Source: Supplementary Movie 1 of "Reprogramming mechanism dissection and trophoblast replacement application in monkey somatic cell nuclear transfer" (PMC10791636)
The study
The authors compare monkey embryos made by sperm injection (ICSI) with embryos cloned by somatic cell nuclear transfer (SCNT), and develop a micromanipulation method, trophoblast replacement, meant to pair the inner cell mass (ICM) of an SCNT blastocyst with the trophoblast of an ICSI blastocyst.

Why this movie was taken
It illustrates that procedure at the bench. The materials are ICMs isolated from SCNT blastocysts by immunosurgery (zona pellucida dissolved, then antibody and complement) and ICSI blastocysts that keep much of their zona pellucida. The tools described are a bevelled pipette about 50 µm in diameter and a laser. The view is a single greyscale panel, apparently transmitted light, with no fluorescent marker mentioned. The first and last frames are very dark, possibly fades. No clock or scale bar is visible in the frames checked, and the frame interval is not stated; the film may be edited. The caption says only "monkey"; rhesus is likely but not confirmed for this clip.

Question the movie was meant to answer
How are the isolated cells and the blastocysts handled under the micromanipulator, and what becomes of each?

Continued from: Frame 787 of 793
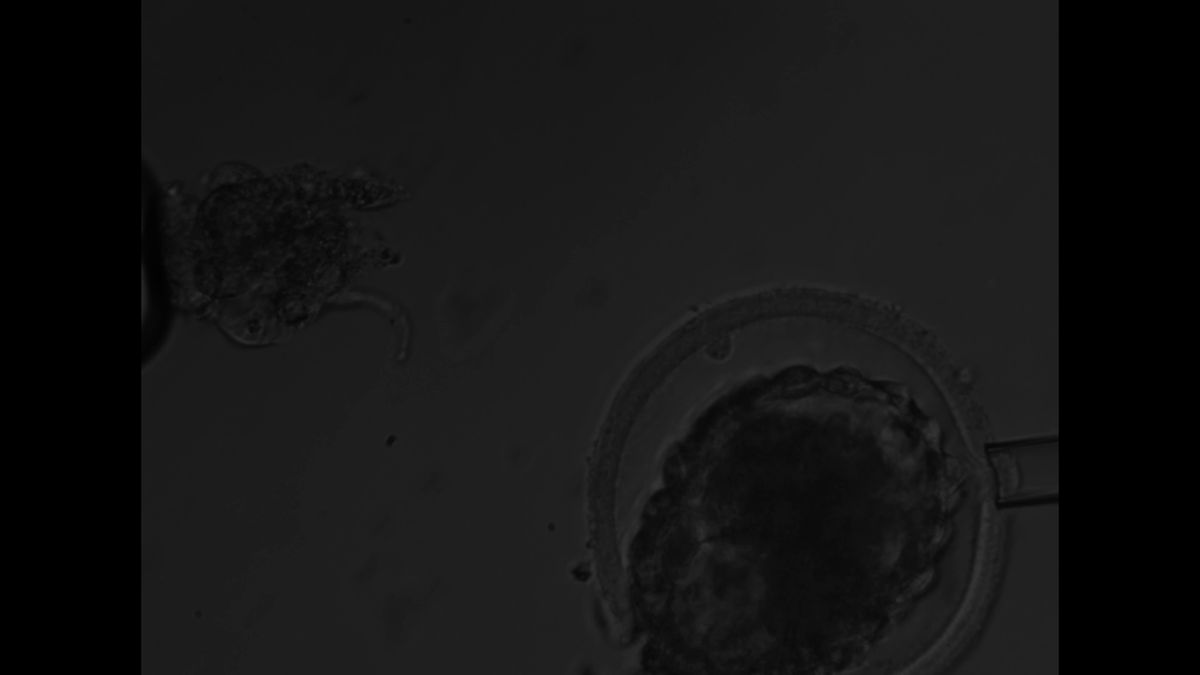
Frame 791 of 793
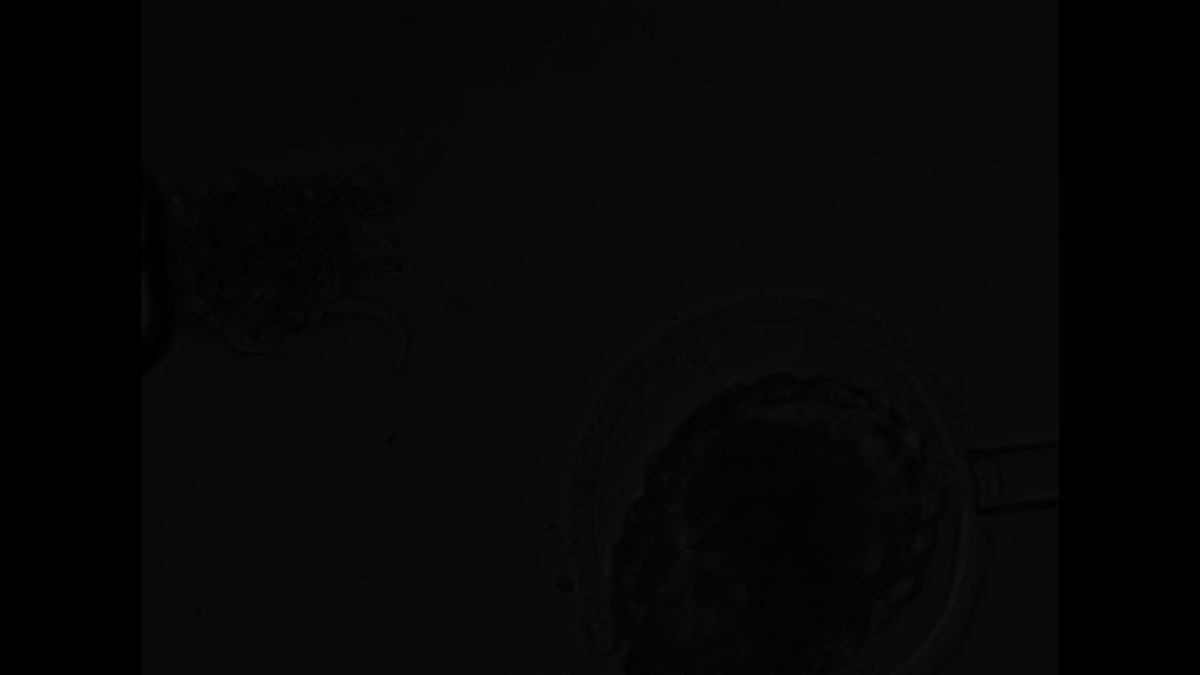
The reconstructed embryo, if this is the one, is being carried slightly toward the discarded piece by the pipette pinching its zona, and its cells show no clear response. Zona, embryo and the small bleb between them shift together with that pipette, so this is manipulation rather than renewed recoil. The embryo doesn't lag behind, as expected if it is held within the zona, but the move is too small and brief to tell adhesion from simple confinement. The fine lines at the pinch travel along unchanged, so they could still be retraction fibres or zona creases.

The outer cells stay bulged and the severed strand keeps its curl, which again fits largely permanent stretch. The paler patches don't visibly enlarge; their sharper contrast comes from brightening the fade. The film therefore ends with separated tissues and a contracted embryo in its zona. Resealing, cavity refilling, donor cell integration and viability all remain unshown.

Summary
A blastocyst pairs an embryo-forming ICM with a fluid-pumping trophoblast that later builds placenta; the procedure swaps one partner. The film is a chain of about a hundred stills, each held for roughly seven frames, with dissolves and no clock, so frame numbers give order, not speed. At frames 3–17, two clumps, probably SCNT ICMs, carry pale, ballooned cells that fit complement-lysed trophoblast. By frame 99 suction squeezes one clump into the pipette; by frame 129 much of its granular outer mass has been left behind. Between frames 145 and 249, tissue is expelled, drawn back and expelled again through two intakes, then released as one cohesive but elongated piece. By frame 351 the zona of a probable ICSI blastocyst is opened, probably by laser, and its trophoblast bulges outward; the wall is then weakened further, and the pipette enters by frame 455. A rod-like donor piece is left in the cavity by frame 493, then lies crosswise as the tip re-enters (501). After a dissolve, a contracted embryo has its protruding portion gripped, stretched (559–663), and severed (663–785). Its body then rounds up and keeps a dense mass inside the zona through frame 791.

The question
Partly answered. Handling is clear: ICM tissue is stripped by repeated passage through the bevelled pipette (17–249), the recipient wall is opened and entered (335–455), donor tissue is deposited (455–501), and protruding tissue is pulled off between two suction pipettes (559–785). Much lysed outer material is discarded, the donor piece goes into the cavity, and the severed portion stays on the holding pipette. Identities are less clear. The laser pulses are inferred, the pipette's last exit falls in the dissolve, and nothing links the injected embryo to the one trimmed later. Whether the removed part held the recipient's ICM, and whether donor cells survived, attached or developed, is not shown.

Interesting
First, the vesicle outside the zona buckled and thickened as the wall arched through the zona gap (from 359), before pipette contact near 395, while the zona-enclosed trophoblast kept almost the same diameter. The zona may support the trophoblast against its own tension after a leak. Confidence is low, since these could be two blastocysts; dextran tracer and pressure measurements, with and without zona, would test it.

Second, squeezed donor tissue recoiled only partly. The freed piece at 249 kept the pipette's width, and the rod shortened by roughly a quarter on leaving the glass (463–485) but stayed rod-shaped. Cell contacts may have rearranged under squeezing, or relaxation may simply be slow. The shapes are clear, their cause is not. Timed imaging with actin inhibitors and a viability dye would separate living recovery from damage.

Third, after severing, the embryo rounded while a torn strand stayed long and curled (765–791). Cortical tension may drive bulk recoil, while strands yield permanently, perhaps with keratin inside. I am moderately sure of the contrast, unsure of the mechanism, and focus changes between the few stills available; keratin, actin and membrane labelling, plus laser cuts without pulling, would test it.

